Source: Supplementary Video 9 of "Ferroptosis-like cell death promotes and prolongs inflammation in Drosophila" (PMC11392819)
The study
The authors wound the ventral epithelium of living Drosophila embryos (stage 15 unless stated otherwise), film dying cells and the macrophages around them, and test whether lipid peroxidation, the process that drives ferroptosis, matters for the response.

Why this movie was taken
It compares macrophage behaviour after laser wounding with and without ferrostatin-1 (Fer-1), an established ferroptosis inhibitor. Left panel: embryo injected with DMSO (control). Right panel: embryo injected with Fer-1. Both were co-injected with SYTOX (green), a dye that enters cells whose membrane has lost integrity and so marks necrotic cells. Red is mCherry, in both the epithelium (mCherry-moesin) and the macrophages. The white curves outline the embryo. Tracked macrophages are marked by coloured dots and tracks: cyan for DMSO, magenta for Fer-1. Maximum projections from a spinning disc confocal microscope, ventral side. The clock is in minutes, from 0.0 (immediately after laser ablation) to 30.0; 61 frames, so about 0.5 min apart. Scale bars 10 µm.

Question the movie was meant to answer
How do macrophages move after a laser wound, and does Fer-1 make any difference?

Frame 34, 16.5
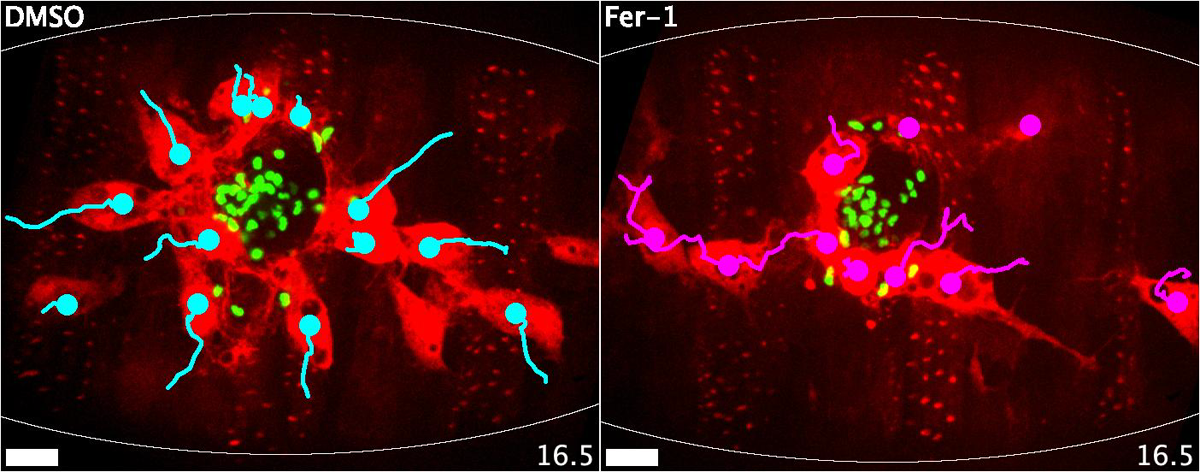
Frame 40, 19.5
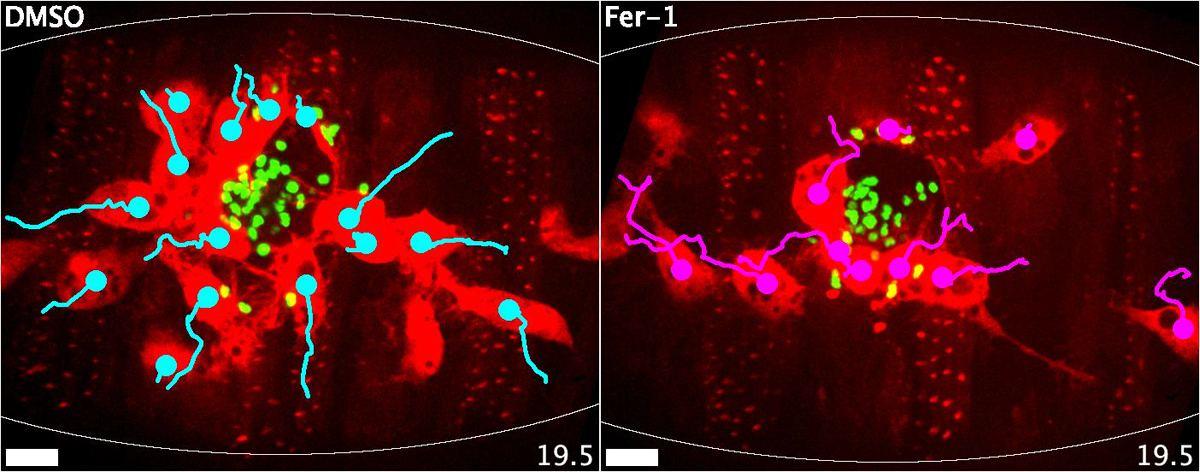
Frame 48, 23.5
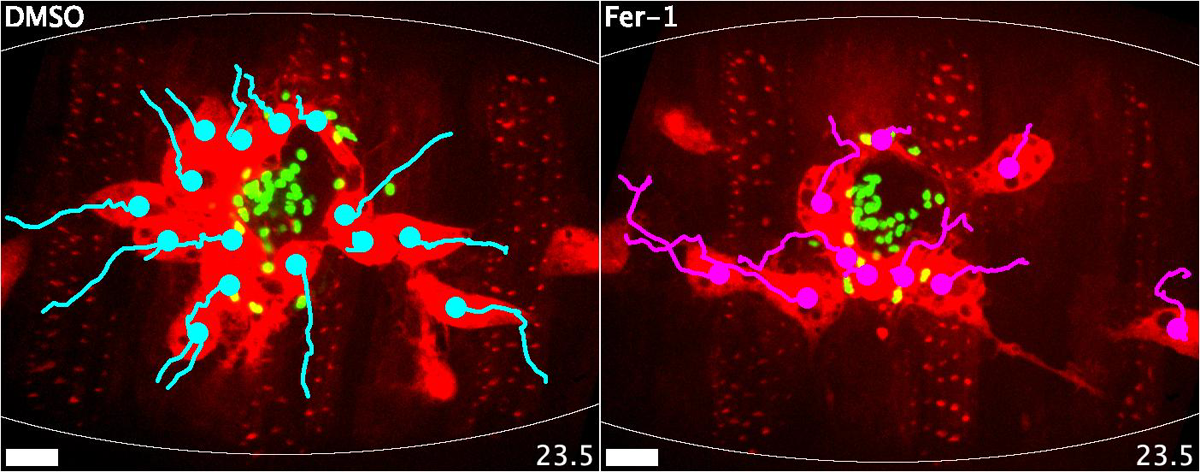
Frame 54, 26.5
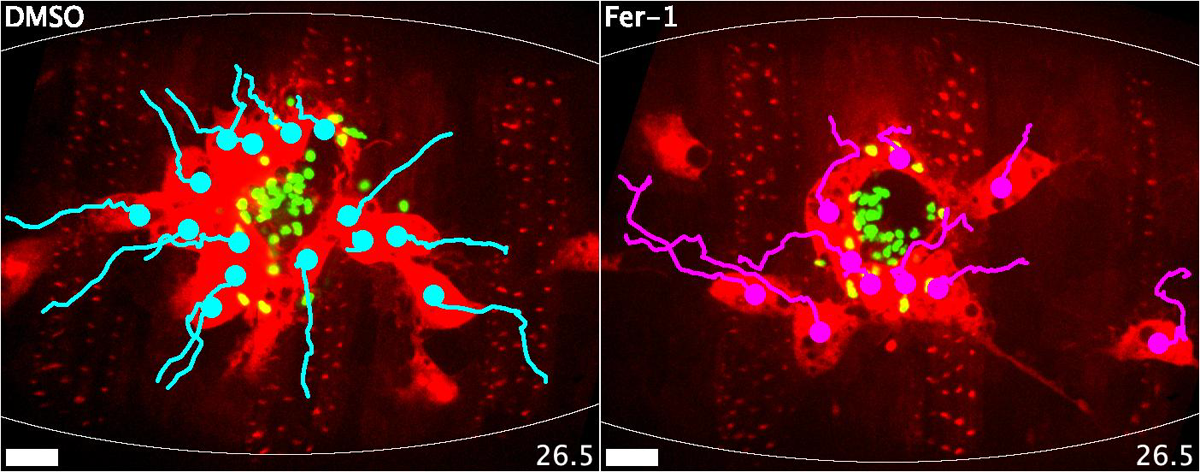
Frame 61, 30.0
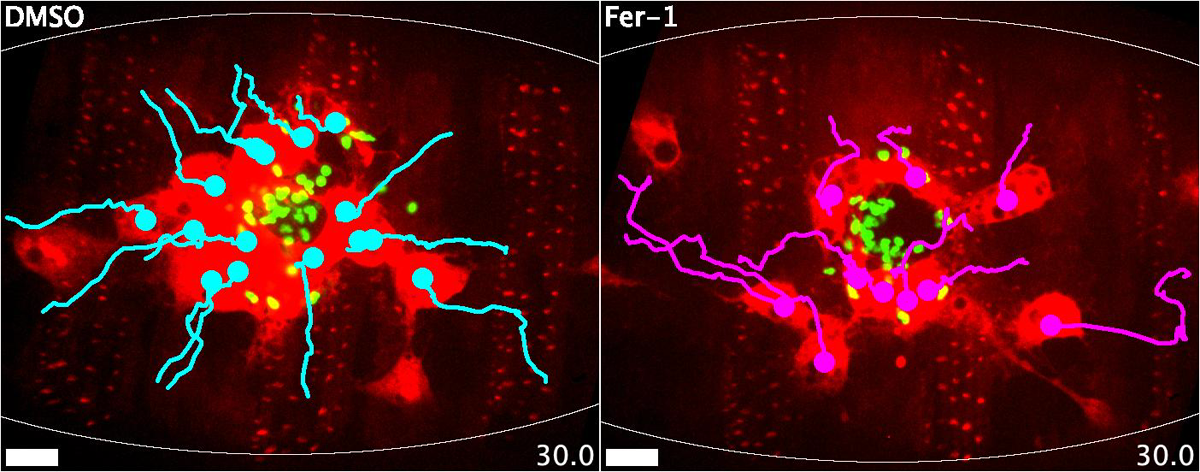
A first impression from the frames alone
Macrophages stop as a ring at the margin in Fer-1 but advance over the dead cells in DMSO. Seen: in Fer-1 several macrophages arrive early, spread along the margin and keep a rounded, largely open centre to 30 min. In DMSO the mass spreads from one side over many central SYTOX-positive bodies. Inference: crossing from rim to centre may be a separate step from recruitment. It could need crowding pressure, a substrate, or a signal from the central dead cells that Fer-1 reduces. The simplest alternative is that fewer cells cannot cover the gap.

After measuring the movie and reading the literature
Macrophage ring around wound, not drug-specific
In the one drug-treated fly embryo shown, immune cells end as a ring around a laser wound while in the one control they lie over about half of the central dead cells, but the drug-treated cells had earlier moved in and out again and an uninhibited wound in the same paper also kept an open centre, so no drug effect on entering the wound is shown.

The test that the claim needs, several matched Fer-1 and DMSO wounds compared at equal time and equal macrophage number, cannot be run: each arm is one embryo and no other movie opened contains Fer-1.

The end states differ. At 30 min macrophage signal overlies 10 of 18 central SYTOX bodies in DMSO and 5 of 19 in Fer-1, with the same order at four thresholds, and the open hole is about three times larger in Fer-1. The images are saturated projections, so this is overlap, not depth or engulfment.

The sequence claimed is less sound. DMSO macrophages also surrounded an open centre, and cover rose mainly after about 24 min. In Fer-1, one cell body and one protrusion (2 macrophages) lay inside the wound at 11.5-15 min and then moved to the rim. The hole grew meanwhile, although northern and southern rim bodies stayed about 150 px apart, so the cells probably withdrew; east-west recoil and focus were not excluded.

A need for a Fer-1-sensitive signal from the centre is not supported. Video 3, without Fer-1, keeps an open core to 30 min: 0 of 18 core bodies are covered and 3 of 23 rim bodies are. Video 1 forms a ring and then fills. Matched on surrounding macrophage area, Fer-1 cover was higher in 17 of 17 bins, but the bins are not independent and the DMSO frames in them are nearly all from 9-14 min. A cruder match was mixed, 5 of 8 levels for Fer-1 and 2 against.

Two measurements cut against a purely numerical account. DMSO had many surrounding macrophages for about ten minutes before its centre filled, and the innermost disc was covered late in DMSO and hardly in Fer-1. Cover therefore depends on more than number; time, wound shape and a modest Fer-1 effect all remain possible.

The source paper shows the Fer-1 ring as a still in Fig. 6a, and an open control core and a filled control wound in Fig. 1. It quantifies first contact, recruitment delay and directionality, not central cover. Fer-1 suppresses Annexin V at the edge but not SYTOX. Weavers and colleagues inferred a margin source of attractant, which suits rim accumulation. What is left as new is the entry and exit of 2 macrophages in 1 Fer-1 embryo.

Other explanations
(1) Fer-1 removes a signal that draws macrophages from rim to centre; about 10%. For: the final difference, 10/18 versus 5/19 bodies, and late innermost cover. Against: 2 Fer-1 macrophages entered at 11.5-15 min, when DMSO cover was near 0; open core in Video 3 without Fer-1; Fer-1 suppresses Annexin V, an edge label, but not SYTOX. n=1 per arm. 
(2) Fer-1 delays assembly, so the ring is an earlier stage; about 40% as a contributor, overlapping with the best explanation. For: the paper's delayed recruitment (Fig. 6b); fewer tracked cells within 150 px at frame 55, 9 versus 14. Against: this Fer-1 embryo had more cells close early, 4 versus 1 within 75 px at frame 25, and equal numbers, 5 and 5, at frame 55. 
(3) Recoil or focus shift re-opens the Fer-1 hole; about 15%. For: diverging denticle strips. Against: rim-body spacing unchanged over frames 28-40. East-west recoil and focus were not tested. 
(4) Missing substrate at the centre: untestable, no basement-membrane label. 
(5) Saturation artefact: under 5% for the final order, which holds at 4 of 4 thresholds; depth remains unknown.

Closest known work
Nearest: PMC11392819 (source; opened): same embryos; delayed recruitment and reduced directionality with Fer-1; does not compare rim with centre. 
PMC4985561 (Weavers 2016; opened in passages): infers attractant from wound-margin cells rather than damaged tissue, for about 30 min. Same: a reason for rim accumulation. Differs: no Fer-1, no core cover in the passages read. 
PMC4503800 (opened in passages): Draper and macrophage numbers at wounds; nothing on crossing in those passages. 
PMC13614384 (opened in passages): basement-membrane breakdown and macrophage attachment, larval/adult. 
PMC7372224 (abstract only): neutrophil swarms need signalling at the wound core. 
Left as new: only the in-and-out movement of 2 macrophages in 1 Fer-1 embryo.

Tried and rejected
Fixed central disc with denticle drift: support only, because strips diverged. First matched test counted the covered disc as supply; redone with an annulus that excludes the centre and is centred on the SYTOX core. Early hole values near 20,000 px² are capped by the 85 px search radius. Whole-frame yellow fraction mixes rim and core. Dot counts depend on which cells the authors tracked. Video 8 judged by eye, no SYTOX.

